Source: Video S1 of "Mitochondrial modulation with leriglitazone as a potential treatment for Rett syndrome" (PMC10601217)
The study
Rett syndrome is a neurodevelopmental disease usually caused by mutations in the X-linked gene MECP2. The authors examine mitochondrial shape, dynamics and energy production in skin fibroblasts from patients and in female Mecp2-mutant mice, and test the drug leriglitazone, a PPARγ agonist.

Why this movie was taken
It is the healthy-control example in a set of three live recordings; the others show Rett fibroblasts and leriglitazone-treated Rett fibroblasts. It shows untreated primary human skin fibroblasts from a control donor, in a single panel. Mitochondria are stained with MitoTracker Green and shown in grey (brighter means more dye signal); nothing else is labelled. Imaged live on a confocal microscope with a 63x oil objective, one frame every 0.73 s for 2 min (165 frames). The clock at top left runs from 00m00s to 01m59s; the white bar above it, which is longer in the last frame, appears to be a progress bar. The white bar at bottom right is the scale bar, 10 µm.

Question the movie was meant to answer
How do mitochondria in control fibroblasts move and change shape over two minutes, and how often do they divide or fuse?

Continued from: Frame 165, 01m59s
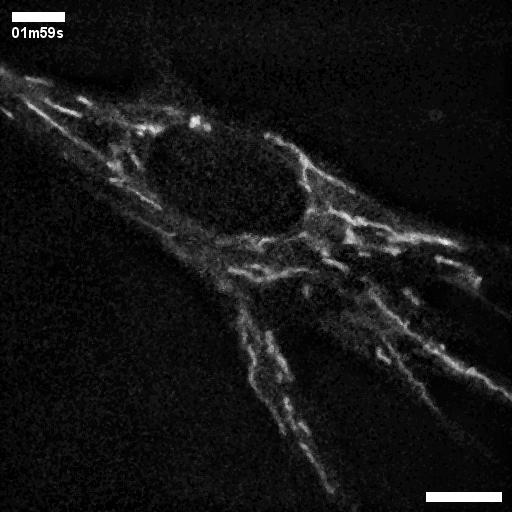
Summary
This control fibroblast keeps a mixed mitochondrial population: long tubules run into its processes, while shorter rods, curls and branches crowd around the nucleus. In other cells, motors on microtubules position mitochondria, mitofusins and OPA1 fuse them, and DRP1 divides them; none of these was labelled here. The long thread holds its course from 0 to 119 s, which suggests tethering, though it kinks at 26-31 s and turns wavy and dimmer after about 106 s. Other mitochondria mainly reshape in place. A hook at the nuclear edge folds into a knob by 3 s, reopens at 12-14 s, and goes on folding and opening. A perinuclear ring opens at 28-32 s into a zigzag that lasts to the end. The straight tubule's outer tip advances about 2.5 µm by 52 s, then falls back. A rod bends at 74 s, tightens into a cup at 84 s and straightens by 103 s. A spur grows from a tubule tip to 1.5-2 µm at 94 s and is gone by about 100 s. At the nuclear edge, a near approach at 52-54 s stops about 1 µm short; a contact at 109-111 s lasts about two seconds.

A depth shift returns for single frames every 8 s (clear at 63, 71, 79, 87, 95, 103, 111 and 119 s). It makes long stretches appear and vanish, and is not mitochondrial behaviour.

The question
The movie answers the question partly. It clearly shows the style of movement: frequent bending, curling and brief apparent contact, with little net transport. The long thread's fixed course and the rod's bending cycles (74-103 s) show this best. It does not give division or fusion rates. I saw no certain event of either kind. The nearest to division is the knob, which appears as two bodies at 48-50 s and rejoins, then as two lobes again from about 107 s, too late to follow. The best candidate for fusion, at 109-111 s, separates within seconds; transient fusion followed by fission is known in other cells (PMC3359327), so it is not ruled out. Because one plane follows one cell with shifting depth, zero certain events does not mean zero events. Any automated count from such a recording should leave out the displaced frames, where tubules seem to break and join.

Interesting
First, the knob lies at the end of a rod that stays on the same line throughout, so it may be the curled end of a longer tubule; it could also be a swollen or targeted mitochondrion. I have moderate confidence in reversible folding and less in continuity with the rod. Its separation into two bodies at 48-50 s could be a ring seen in part, or division and refusion. Fast 3D imaging, with DRP1 and mitophagy markers, would separate these.

Second, the straight tubule's tip advances and retreats while its shaft kinks and straightens, and both it and the long thread are wavy at 119 s. Opposing motors, an elastic tether or slackening of the process could do this. The movement is fairly certain, its cause is not. Microtubule co-labelling, nocodazole and kinesin or dynein inhibition would test it.

Third, the nuclear-edge fork recurs at the same place throughout although its arms vary. It is probably a stable three-way junction, but overlap is possible. Matrix-targeted photoactivatable GFP, activated in one arm, should spread into the others if their matrix is continuous, and would also test the contact at 109-111 s.

